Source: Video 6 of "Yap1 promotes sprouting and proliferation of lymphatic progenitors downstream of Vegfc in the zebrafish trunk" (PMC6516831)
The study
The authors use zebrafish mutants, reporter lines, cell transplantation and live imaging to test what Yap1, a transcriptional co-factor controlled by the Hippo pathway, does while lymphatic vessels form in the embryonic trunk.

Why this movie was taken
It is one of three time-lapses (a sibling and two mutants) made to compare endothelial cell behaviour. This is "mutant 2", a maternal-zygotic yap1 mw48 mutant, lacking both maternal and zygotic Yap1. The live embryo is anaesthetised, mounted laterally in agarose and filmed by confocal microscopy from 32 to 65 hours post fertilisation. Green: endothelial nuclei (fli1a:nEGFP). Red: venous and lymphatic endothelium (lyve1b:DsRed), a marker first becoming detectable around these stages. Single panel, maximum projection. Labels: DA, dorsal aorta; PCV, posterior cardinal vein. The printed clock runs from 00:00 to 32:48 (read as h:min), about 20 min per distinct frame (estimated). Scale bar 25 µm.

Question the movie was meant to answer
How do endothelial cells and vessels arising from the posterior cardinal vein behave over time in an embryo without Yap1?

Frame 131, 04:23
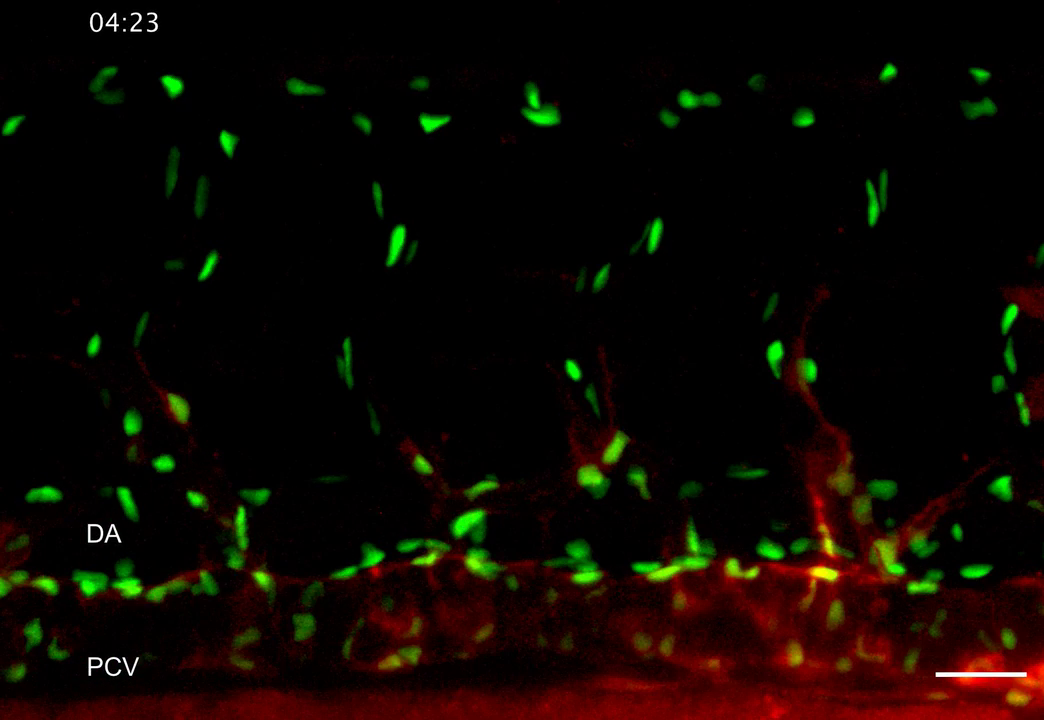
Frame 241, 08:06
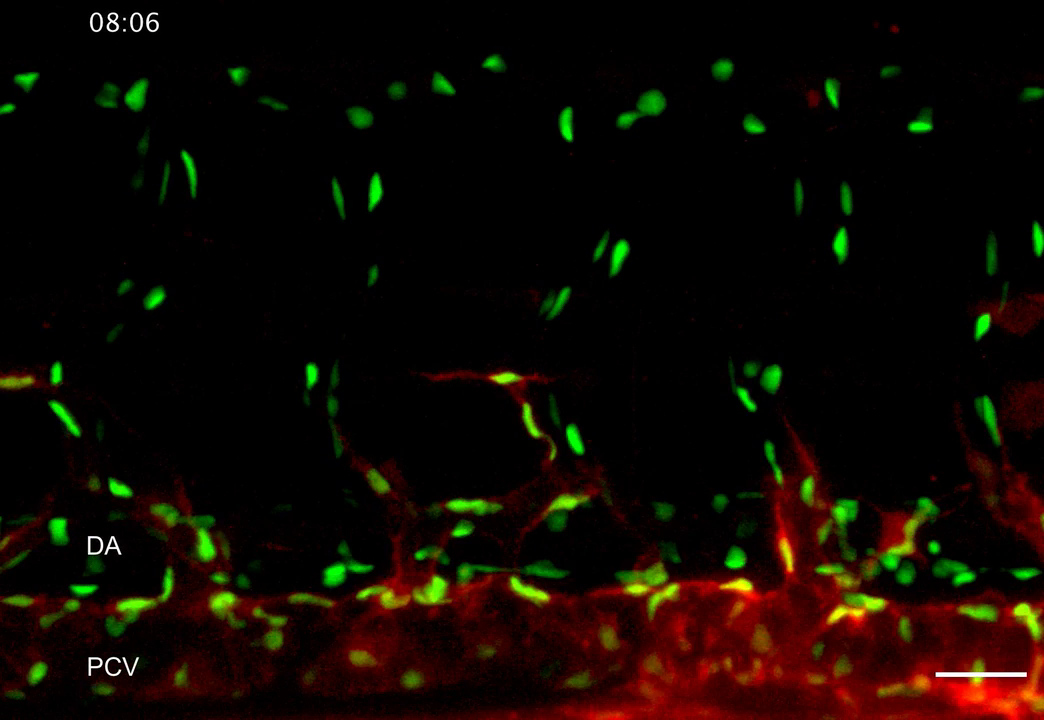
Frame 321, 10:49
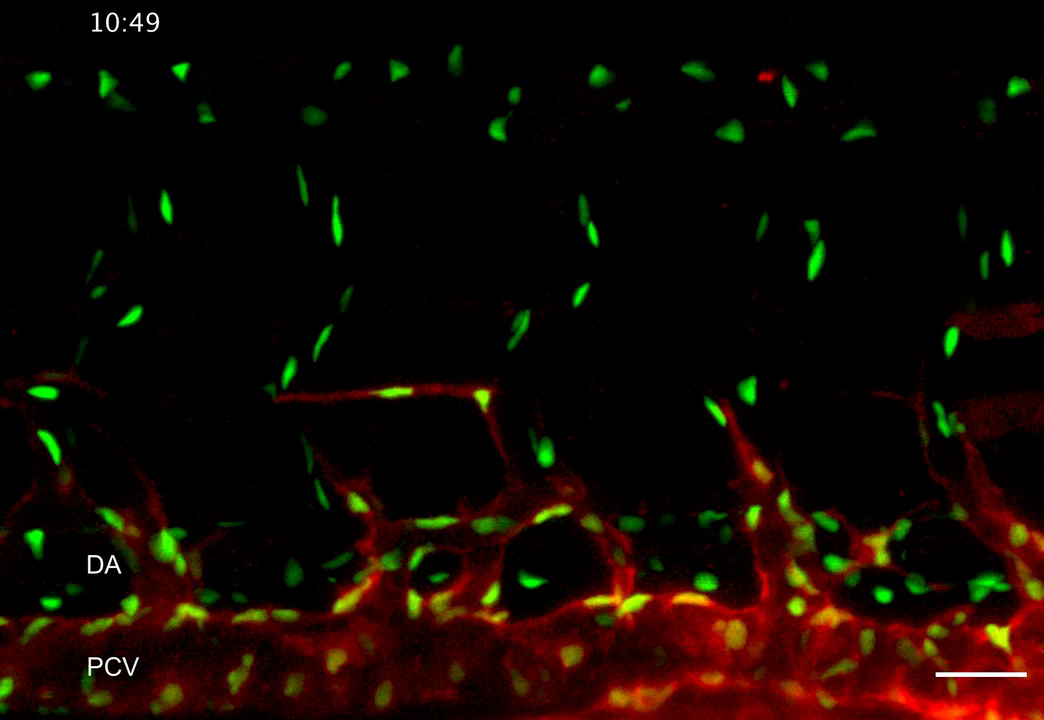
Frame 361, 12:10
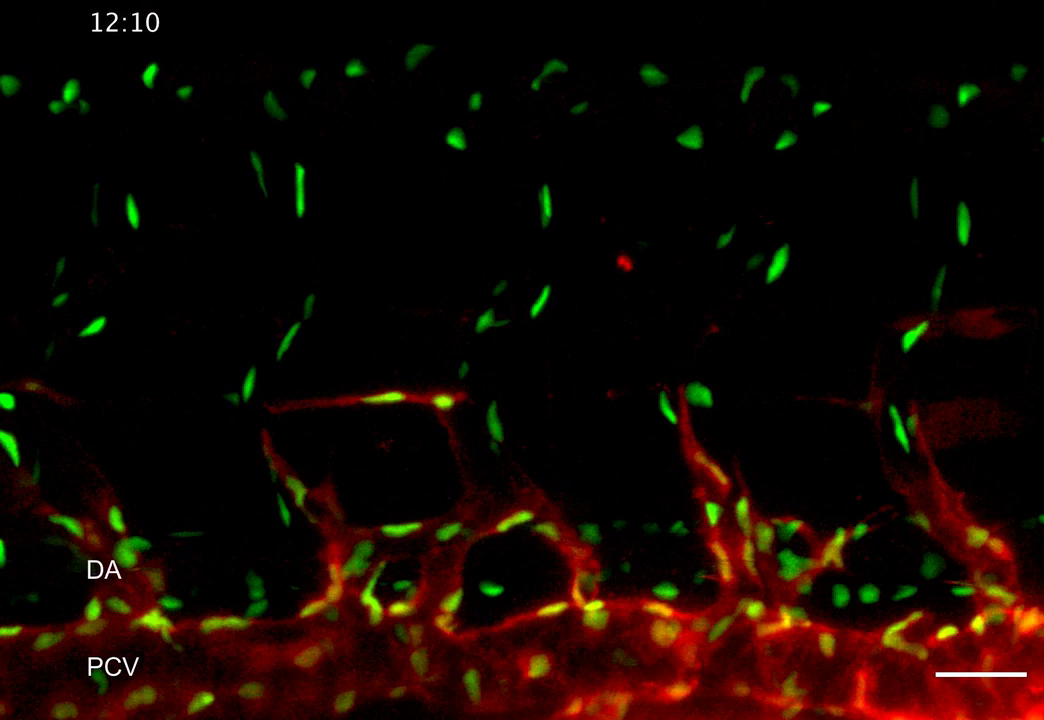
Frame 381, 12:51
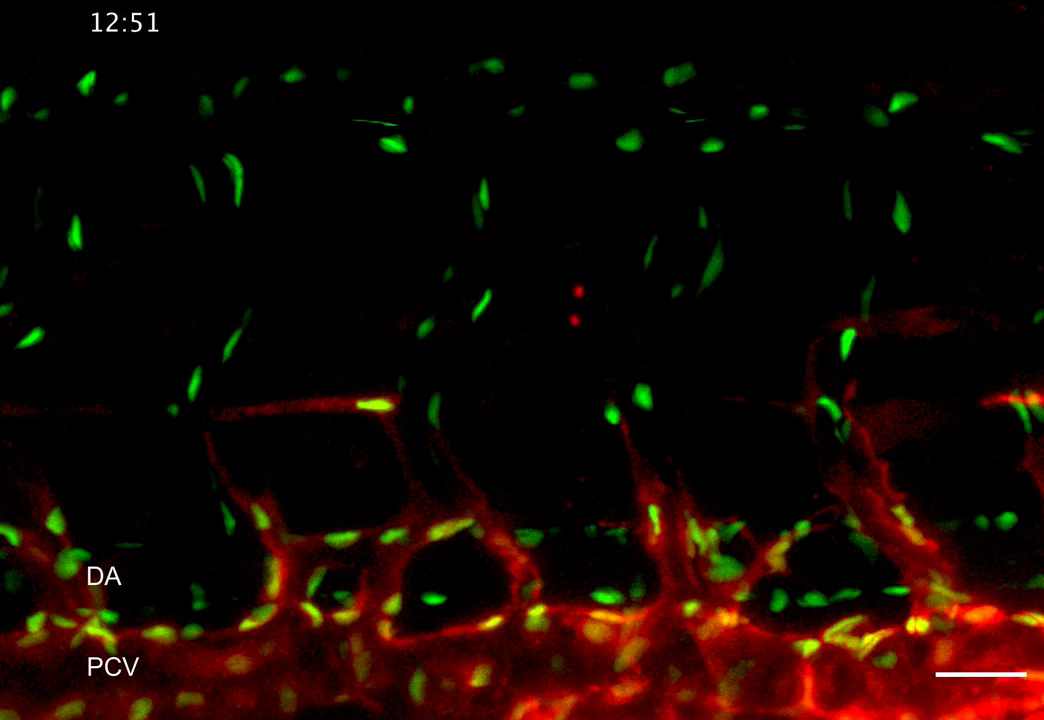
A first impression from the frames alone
Neighbouring secondary sprouts join sideways above the aorta, and this arcade outlasts one of the vein roots. Frames: a nucleated lyve1b-positive strand runs along the body axis above the aorta early on, closes loops with the vertical columns by about 10:00, and is still present at the end. After the mid-trunk cells' nearer root parts (about 17:55), their remaining route to the vein runs through this region. Established knowledge: secondary sprouts are usually described as separate dorsoventral outgrowths, and the thoracic duct forms ventral to the aorta. Inference: lateral fusion may divert cells or flow, so two roots end up serving one myoseptal site. One embryo cannot link this to loss of Yap1.

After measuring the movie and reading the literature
Vein sprouts join sideways; one root detaches
In one fish embryo without Yap1, two neighbouring vein sprouts are linked by a strand above the aorta from the start of filming, and one of them gains an extra root to the vein, loses it about nine hours later, and stays joined to the vein mainly through another root of its own.

What cannot be tested comes first: the file is a maximum projection, with no depth, no flow and no count across embryos. All that follows is one arcade and one lost root in one embryo.

In the normal trunk, cells leave the cardinal vein as separate sprouts that climb past the aorta. Here two neighbouring sprouts are joined sideways just above the aorta by a strand with nuclei. By eye it is there at frame 1, not first at frame 131. By measurement it is near noise until about frame 195 (weakest point 3.9-8.8), clear from 221 (15.3) to 381 (49.6), nearly fails at 461 (11.7), and is 25-40 later. Masking the printed labels does not change this. Of three intervals measured in this embryo only this one is linked; the others read 0.7-1.8, and six sibling readings 0.0-4.4. Fusion rather than overlap is therefore likely, not proved.

The first reader's account of the roots needs correcting. The root that is lost is the rightmost of three. It is a faint line at frames 201-221, thick by 305, strongest at 411-481 (84-89), parts at 16:54 to about 17:30, and reads 2-4 from 22:19 on, leaving a stub. Afterwards the column's direct middle root stays connected (37-82), so the arcade is not its only way to the vein, and nothing shows that cells or flow were diverted. I had thought the middle root was the column's first root, kept throughout. My own measurement speaks against that: readings drop to 1.2-3.0 at frames 61-101 and 161-181.

The fusion is reported. The authors describe abnormal connections between sprouts of adjacent segments, citing this movie, and Figure 3H puts arrowheads on both loops, including the opened one at 62.46 hpf. What is left is the order and timing of one root's gain and loss, which no passage I read describes. The other mutant shows loops but no clear arcade, so 0 of 2 other movies repeat it.

Removal of a redundant limb is ordinary in this tissue: transient three-way connections do so in wild type. Yap/Taz block reduced regression of another vein plexus, but Taz is not removed here and one event cannot test that. Failed maintenance, a former arterial base, and damage remain open. A z-stack, a junction marker and flow imaging in many siblings and mutants would decide. I score it low.

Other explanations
1. Strands crossing at different depths (about 15%): needs z-stacks, not available; against, stable junctions with nuclei. 2. The right root includes the former arterial base of the segmental vessel, resolving as in normal artery-to-vein change (about 20% for the root loss): for, a dim green cell and dotted line there at frames 81-201; against, the stub is bright lyve1b and stays on the vein. 3. Poor vessel maintenance without Yap1 (about 15%): Astone et al. cite a need for Yap1 in maintenance; against, other columns thicken meanwhile. 4. Phototoxicity or mounting strain (about 10%): large drift at frames 361-421, some 3 h before the break; not excluded. 5. Reporter fading or label overlap: rejected, since the gap darkens while stub and neighbours stay bright and masking changes no A-B or right-root value.

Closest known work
Nearest: PMC6516831, the source paper (opened, passages and Figure 3): same embryo, same fusions and loops. Left as new: only the order and timing of root gain and loss, 1 event, whose end state is already in Figure 3H. PMC6737902, Geudens 2019 (opened, passages): three-way connections in at least 77.5% of future arteries lose one limb; same kind of turnover, between a secondary sprout and a primary vessel. PMC7904002, Vash1 2021 (opened, passages): sprouts reach two vessels in 13.8% versus 2.4% in controls and connections resolve late; links are to vessels, not a supra-aortic arcade. PMC6033906, Astone 2018 (opened, passages): active Taz gives horizontal links between intersegmental vessels. PMC5378338, 2017 (opened, passages): blocking Yap/Taz reduces vein-plexus regression; here one root is lost without Yap1, with Taz not removed. PMC8205915 and PMC10900589 (opened, passages): retracting or unstable sprouts. PMC4401640, PMC4401649, PMC3795766 (abstract openings only): pruning by cell rearrangement.

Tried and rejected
Start at frame 131: the strand is visible at frame 1. Arcade as the column's only remaining route: the middle root stays connected. Middle root as a continuously kept first root: dropped, as early readings fall to 1.2-3.0. Printed labels as a false bridge: masked, A-B and right-root values unchanged; two middle-root values fell from 119 to 45 and 67 to 37 but stayed connected. Motion streak as the break: it lasts in later clean frames. Mutant 1 reading of 86 as a repeat: not accepted.

